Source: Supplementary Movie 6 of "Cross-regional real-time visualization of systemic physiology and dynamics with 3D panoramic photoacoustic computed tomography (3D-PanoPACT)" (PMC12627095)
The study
The authors build a photoacoustic scanner (laser pulses in, ultrasound out, 1024 detectors on a hemisphere) and use it to image organs and the whole body of living mice in 3D without surgery on the trunk.

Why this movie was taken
To follow a small-molecule probe through the body. An anaesthetised 12-week-old nude mouse (NU/NU) receives about 0.4 ml of A1094, a dye absorbing near 1064 nm, through a tail vein over 90 s; injection onset is time zero. Imaging is at 1064 nm, where blood also absorbs, one volume per 5 s. Left: grayscale photoacoustic anatomy with labels for heart, liver, intestine, mesenteric artery, iliac artery, ureter and bladder. Right: the same anatomy overlaid with colour for percentage signal increase over the pre-injection image, blue (10%) through magenta to orange (80%); increases below 10% are not coloured. A syringe icon marks administration. The clock is in seconds. Scale bar 5 mm.

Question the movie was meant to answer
Where in the body does the signal change after the dye is injected, when, and by how much?

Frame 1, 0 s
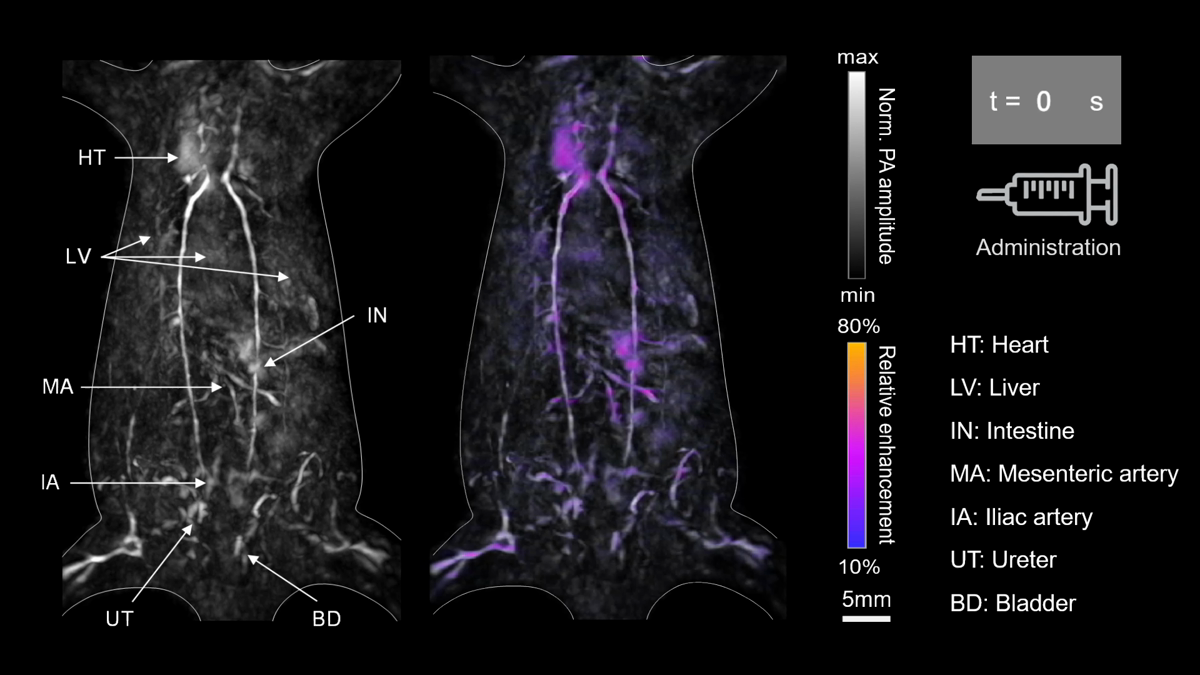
The system is the circulation of an anaesthetised mouse and the organs it feeds. Before dye arrives, contrast at 1064 nm comes mainly from haemoglobin, with oxyhaemoglobin absorbing more than the deoxygenated form, so blood-rich structures stand out: the heart, mesenteric and iliac arteries, limb vessels, and two long trunks that are probably the internal thoracic and epigastric vessels of the body wall. Dye from the tail vein should return through the vena cava to the right heart, cross the lungs, and be pumped to every organ within seconds. The liver and kidneys are the usual clearance routes for small dyes, into bile and urine respectively; this experiment tests where A1094 goes and when. The 0.4 ml dose is also roughly a fifth of a mouse's blood volume, so it may itself load the circulation.

At nominal injection onset the signal is already above baseline. The heart, the trunks near it, mesenteric vessels and an intestinal patch show mid-scale increases, roughly 30–50%, while the liver is only faintly and patchily raised. This vascular pattern would fit dye in its first passes if the 5 s volume or clock overlaps the infusion. Heartbeat, breathing, gut movement or changing blood content could also contribute, so this frame alone cannot establish dye arrival or clearance.

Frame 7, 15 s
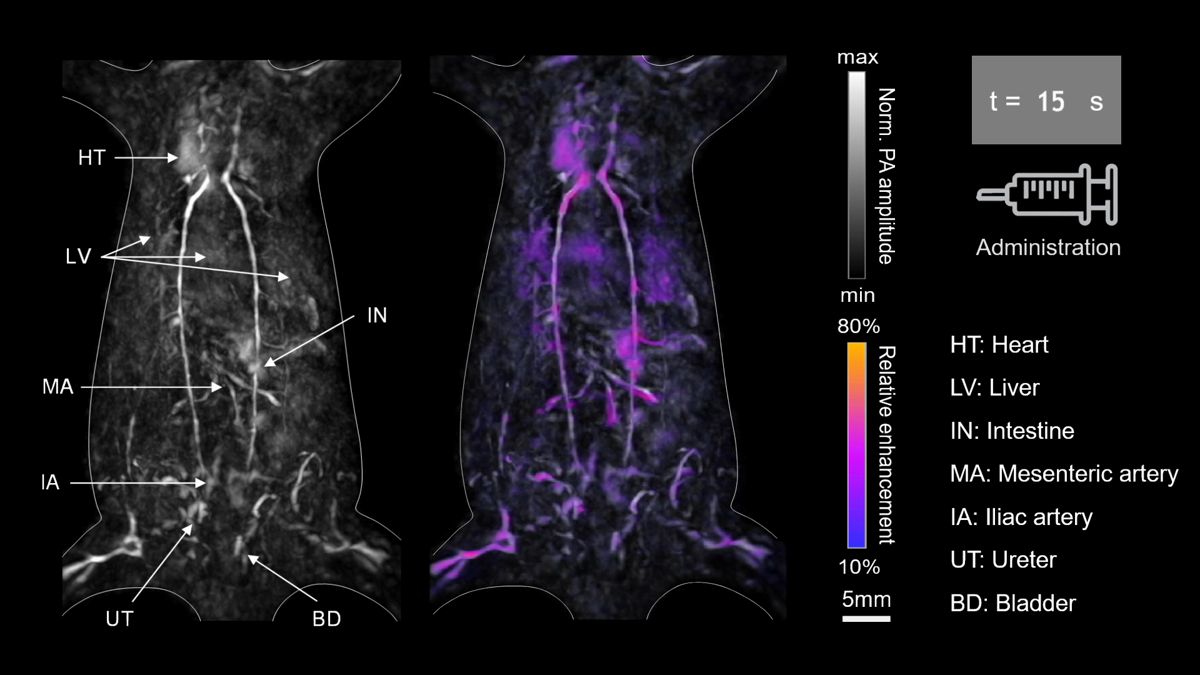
A1094 is now probably spreading through the whole circulation and reaching the liver. Enhancement climbs most clearly between about 2 and 7 s, then only slowly. The mesenteric branches, body-wall trunks and hind-limb vessels all strengthen, with some mesenteric segments passing mid-scale, while the heart stays near its earlier level. A rise held across such separate vascular beds makes local heartbeat or gut movement a weaker explanation, and plain dilution of haemoglobin by the injected fluid should lower the signal.

The liver goes from faint to a low-to-moderate increase across its labelled regions, remaining below the larger vessels. It is supplied by the hepatic artery and by portal blood that has already crossed the gut, and its sinusoids hold much blood, so dye in the blood could explain this without hepatocyte uptake. The patch near the ureter label strengthens slightly, but the bladder shows no clear rise; at 15 s, blood in neighbouring vessels is likelier than excreted dye.

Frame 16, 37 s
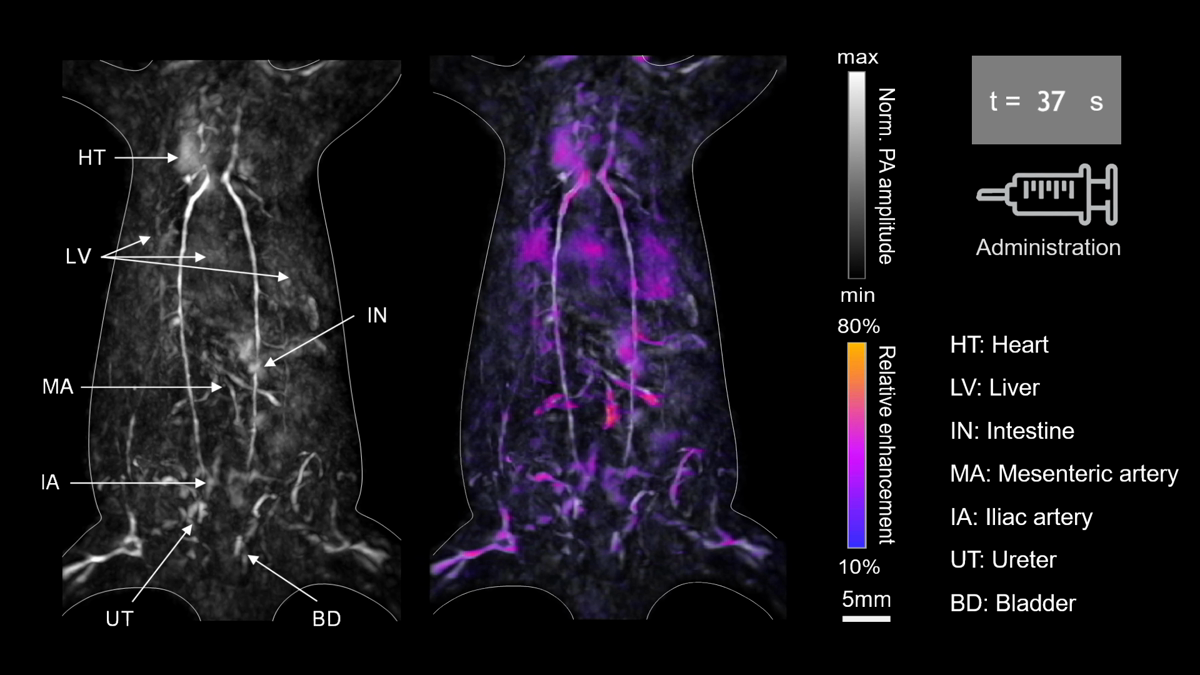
The liver has been gaining signal faster than the heart and has now caught it up in places, which suggests A1094 is beginning to build up there while infusion continues. A compact spot near the liver's midline leads, climbing from about 28% to 40% by 30 s. The lateral region on the opposite side from the main lobe steps up at about 35 s to roughly 36%, while the rest of the organ averages 25–30%. The heart stays at the 32–34% it has shown since the first frame, and the body-wall trunks hold or fade slightly. Dye confined to well-mixed blood should raise these together, so this weakens the earlier blood-only reading. Liver sinusoids are known to be leaky, so dye is probably entering the space around hepatocytes, or the cells themselves; slow filling of the liver's blood pool remains possible.

The outer hind-limb vessels pass an early maximum near 20 s, which fits a first surge of dye through the limb. Mesenteric vessels rise steadily, and one short segment reaches the upper scale. Because the gain is concentrated in a few segments and along vessel edges, local gut movement or altered mesenteric flow may add to the dye signal. The bladder still shows no clear rise, and the ureter patch does not strengthen, so urinary excretion is not evident.

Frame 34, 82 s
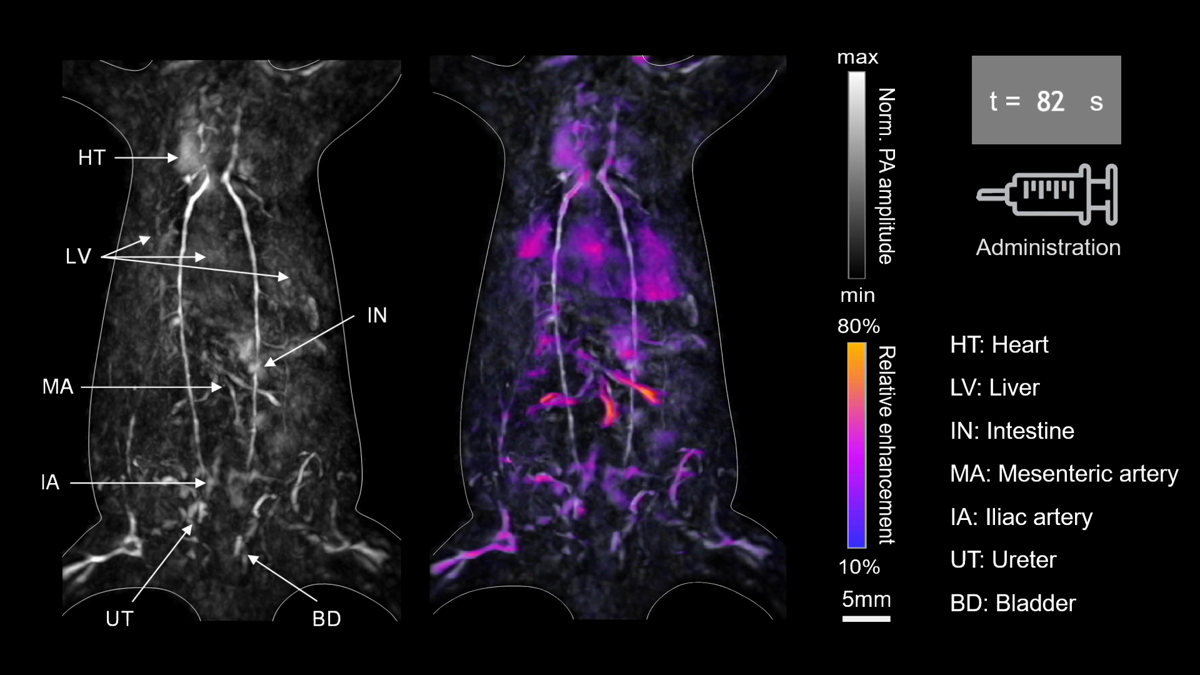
The liver keeps accumulating A1094 while the heart signal stays flat, so hepatic extraction is now the likelier reading. Enhancement deepens in all three labelled regions and spreads between them, until much of the organ stands out with a sharp lower edge against the gut; the strongest parts pass 50%. The heart stays within about three percentage points of the level it showed at time zero. A heart blood signal that does not follow a 90 s infusion is an imperfect guide to dye in plasma, so it cannot show that removal matches delivery; an early-weighted infusion would look similar. The body-wall trunks fade near the heart but gain on one side lower down, so they do not report a general fall in blood dye either. Slow filling of the liver's blood pool is less likely than before, though not excluded.

Three mesenteric segments climb to the upper scale by about 67 s, then level off. Blood concentration alone cannot explain this beside a flat heart; the nearby intestinal patch meanwhile contracts toward its lower edge, so gut movement or local vessel dilation probably contributes. The bladder and ureter still show no clear sustained rise, giving no evidence of urinary excretion.

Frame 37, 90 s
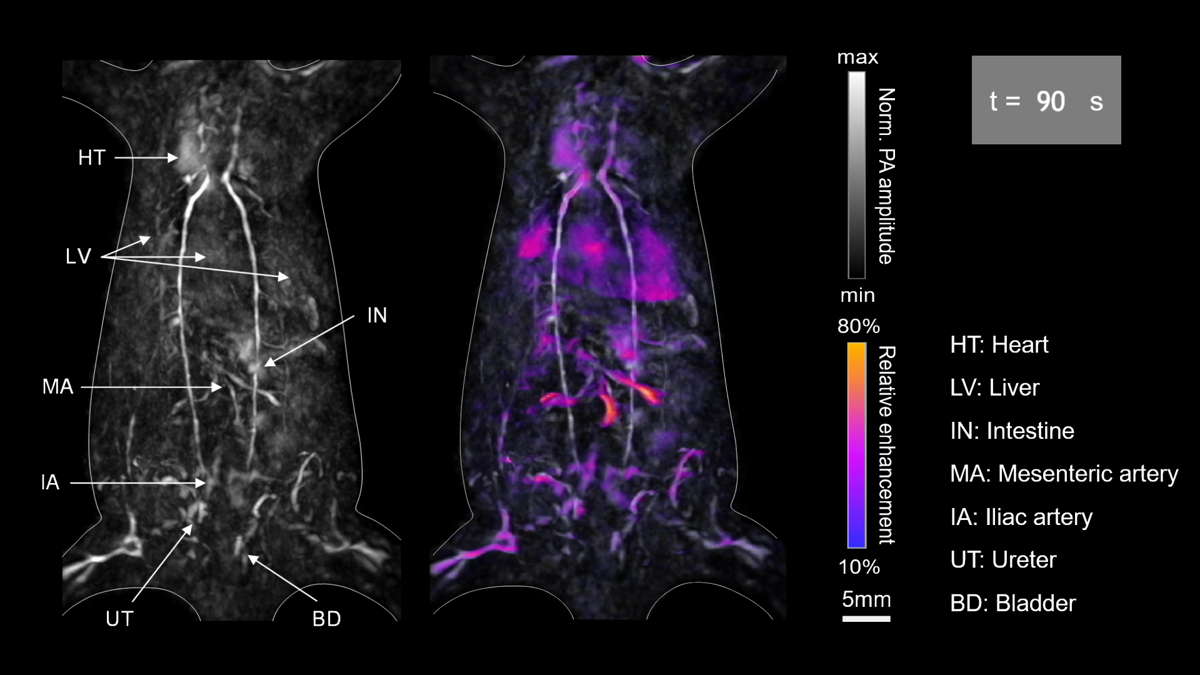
The infusion has just ended: the administration marker disappears by 90 s, matching the stated injection time. From here the body can only redistribute, store or clear the A1094 it already holds, apart from any dye lingering in the tail vein. The organs barely change over these 8 s. The liver deepens slightly, mainly filling in within regions already enhanced, which fits continued extraction from the blood but is too small to add much to the case. The heart, body-wall trunks and mesenteric segments hold their levels, and the bladder and ureter still show no clear rise.

The lack of an immediate fall in blood signal does not show that clearance is slow, since only one or two volumes span this interval and the last dye is probably still mixing. The coming period is a cleaner test: a rising liver beside falling blood would support uptake, whereas parallel decline would favour dye simply held in the liver's blood.

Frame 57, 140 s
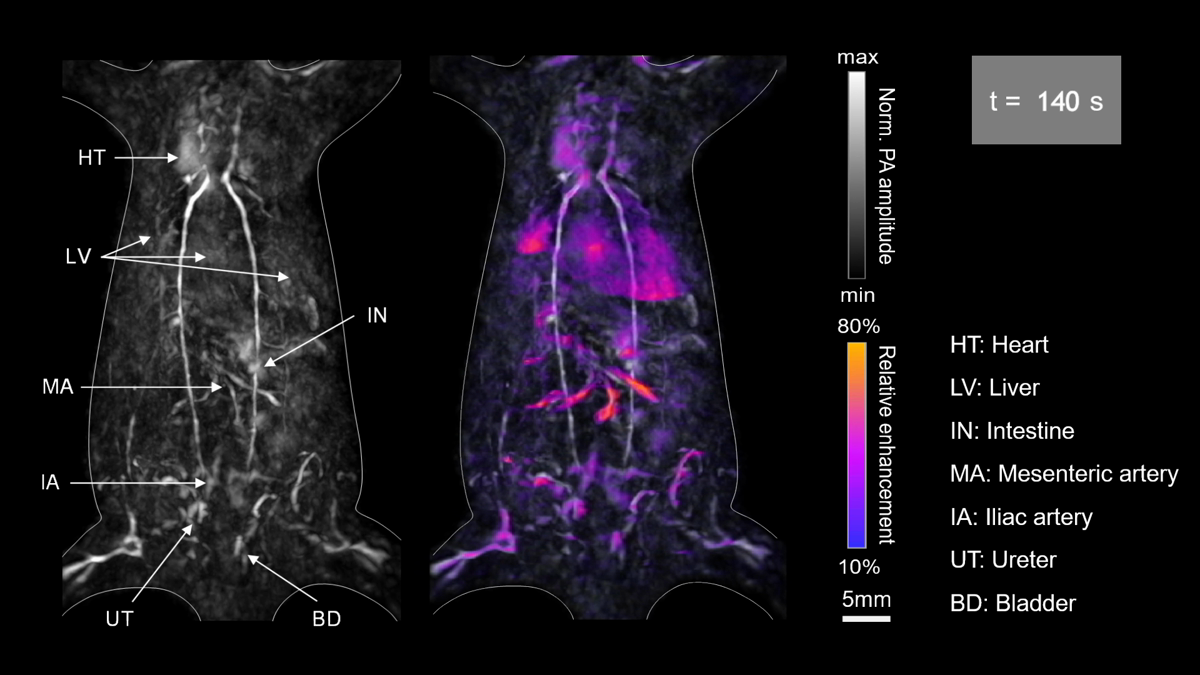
The mouse has probably begun to excrete A1094 in urine, less than two minutes after injection began. The bladder patch starts to rise at about 105–110 s, first at its end toward the head, and its average enhancement goes from about 15% at 90 s to 26% by 140 s, with the strongest part above 40%. Nearby pelvic vessels gain at most a few percentage points, so rising blood dye is a poor explanation. Filtration at the glomeruli and flow down the ureters is the known route for small dyes, although no bolus is seen moving along a ureter, and bladder filling or movement relative to the baseline image could contribute.

The liver also goes on gaining after the infusion ends, so it must be drawing on dye already in the body. Most regions step up together near 105–110 s and then rise slowly, which favours retention over dye simply held in sinusoidal blood. The heart nevertheless holds almost level, and only the outer hind-limb vessels fade modestly. A mouse liver typically receives nearly 2 ml of blood per minute, so high extraction per pass should have lowered blood signal noticeably. Extraction is therefore probably modest, perhaps because plasma proteins hold the dye, or tissues are returning some.

The mesenteric hot segments persist, but one branch straightens and later kinks, so gut movement is probably shifting vessels relative to the baseline image.

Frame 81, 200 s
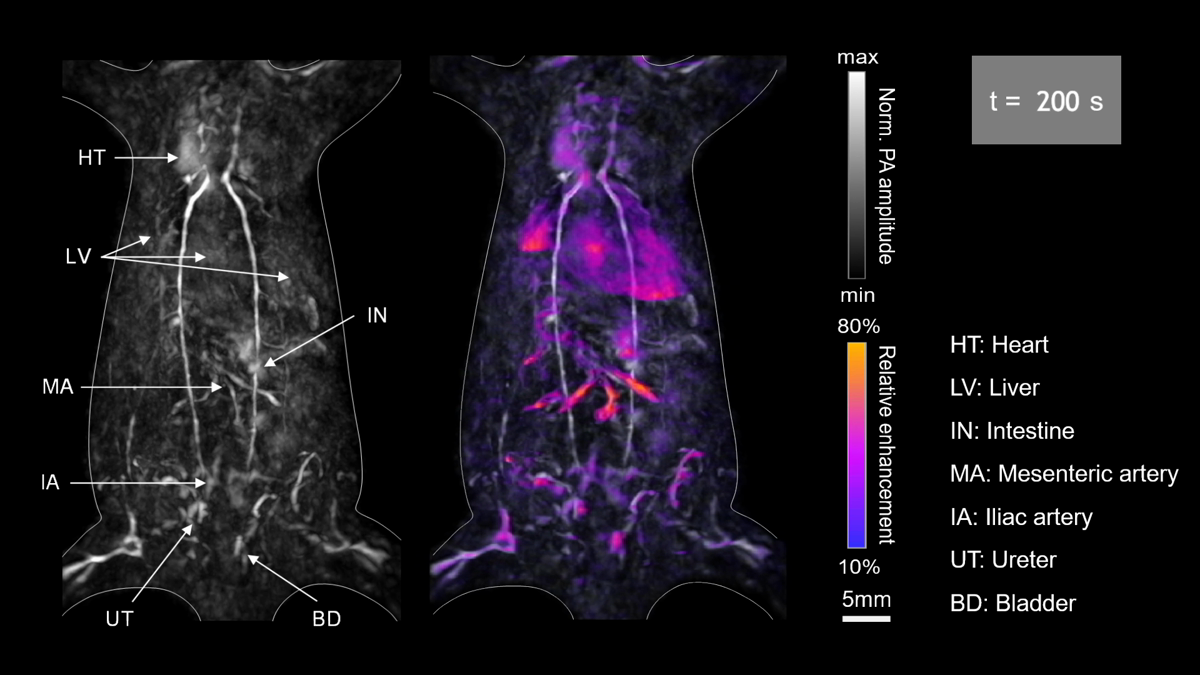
The mouse keeps delivering A1094 to its bladder. The patch at the bladder label rises fastest between about 140 and 180 s, from 26% to 36% on average, and its strongest part passes mid-scale by about 160 s; the enhanced area roughly quadruples and spreads toward the tail. Nearby pelvic and hind-limb vessels hold or fade slightly, which continues to favour dye in urine over dye in blood. A small spot near the ureter label gains only a few percentage points and no moving bolus is visible, so it may simply be a vessel. Bladder filling or movement relative to the baseline image could contribute.

The liver gains a little more, from about 51% to 54% in its strongest lateral region and 35% to 38% centrally, while the heart stays at 32–35% without a trend. Continued uptake from circulating dye explains the liver's rise, but it is not matched by a visible fall in heart blood, so renal and hepatic losses are probably small beside the dye still circulating. The mesenteric hot segments persist, and a small lateral segment brightens abruptly near 157 s, again more like gut movement than a change in blood dye. No new intestinal gain suggests biliary delivery.

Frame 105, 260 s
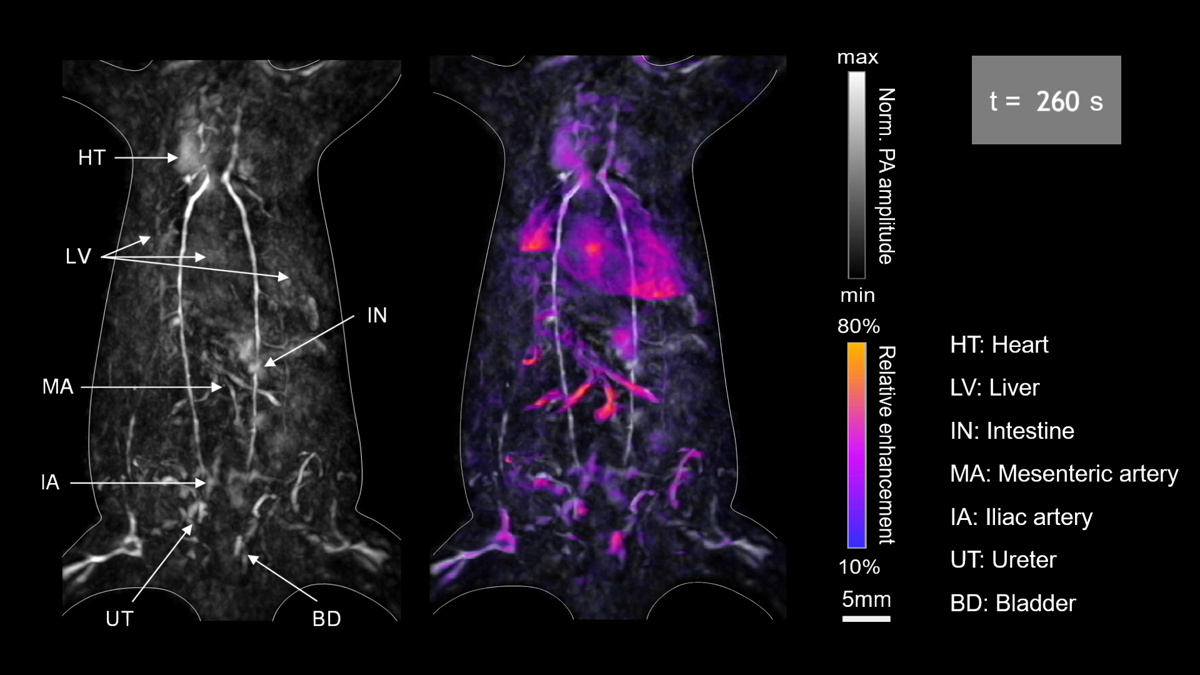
The mouse is settling into a slow phase in which its liver gains A1094 gradually while much of the dye probably still circulates. The liver rises by only about one or two percentage points, mainly by filling in near its lower margin, and the heart holds almost level while the outer hind-limb vessels are slightly lower. Binding to plasma proteins could explain both slow extraction and limited filtration, but the movie does not test it.

The patch at the bladder label goes on lengthening and strengthening through 260 s, reaching about 42% on average, while nearby vessels do not rise. This fits continued urine delivery, although bladder filling or a shift against the baseline could contribute.

The clearest sudden change is in the gut. At about 230 s the hot lower tip of the intestinal patch loses more than a third of its enhancement within a volume or two, while the part above it is unchanged or slightly higher, and at nearly the same time one main mesenteric segment loses signal toward its tip. A lateral segment bends into a hook as well. Such abrupt, neighbouring changes further support gut movement rather than clearance, and give no evidence of bile-borne dye.

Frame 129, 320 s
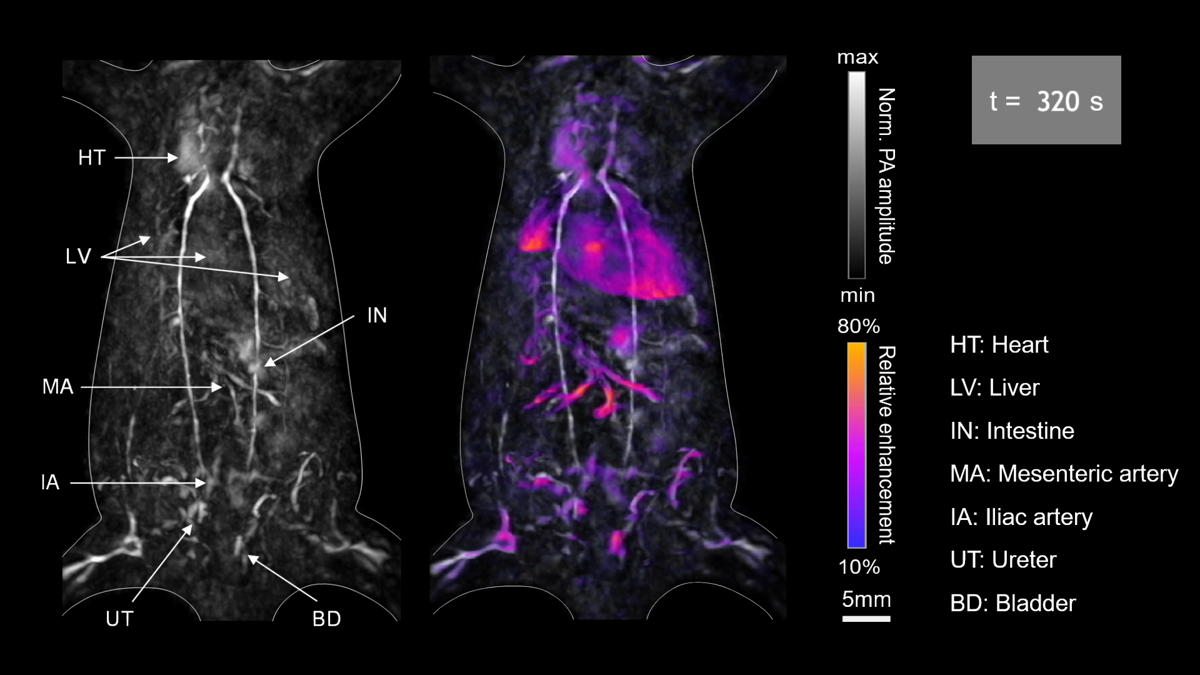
The liver is still taking up A1094, but very slowly: over this minute most regions gain about one percentage point, and the area above 55% expands a little, mostly near the lower margin. The heart stays at 31–36%. Several liver regions and the heart dip together for a few seconds just before 320 s, which is a shared fluctuation and does not mean that the liver has stopped filling. Uptake from dye-bearing blood probably continues, partly offset by return to blood or secretion into bile. In other mice given A1094, liver signal went on rising until 30–60 min (PMC13683954), so a slow climb at this stage would be expected.

The upper part of the intestinal patch has crept up by about two percentage points while its lower tip keeps fading; a shifting gut loop explains both, so bile delivery is still not evident. The bladder patch enlarges slightly, which fits urine still arriving.

The mesenteric segments weaken unevenly. One main branch falls to around mid-scale while its neighbours stay above 60%, and the small lateral hook wavers between about 300 and 325 s. Dye clearing from blood should lower them together, so gut movement or changing flow is likelier.

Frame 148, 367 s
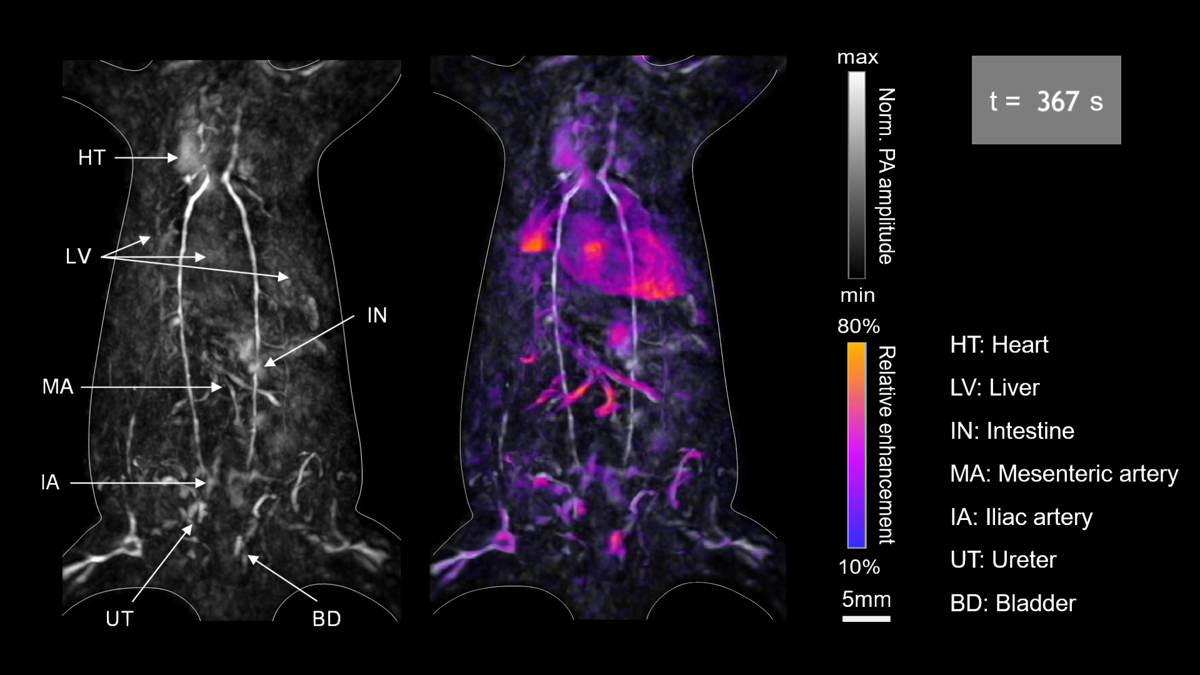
The liver is still gaining A1094 slowly. Its lateral regions, main lobe and lower margin each rise by about one to three percentage points while the heart stays level, so net uptake from dye still in the blood probably continues, partly offset by return to blood or secretion into bile.

The compact spot near the liver's midline is now close to 60%, but it was already among the strongest parts of the liver at 30–40 s and has since gained more slowly than the tissue around it. A gallbladder should fill only after hepatocytes have taken up and secreted the dye, so it ought to lag the liver rather than lead it. A large vessel or thicker tissue is therefore likelier. The upper part of the intestinal patch rises a few percentage points, from about 33% to 37%. This could be bile-borne dye, but the patch's lower tip stays low and its outline has kept shifting, so gut movement is at least as likely.

The bladder patch strengthens slightly, consistent with continuing urine delivery. The small lateral mesenteric hook shortens to a crescent, and the tip of one main branch loses its enhancement along one edge while neighbouring segments stay strong, which favours local gut movement over clearance from the blood.

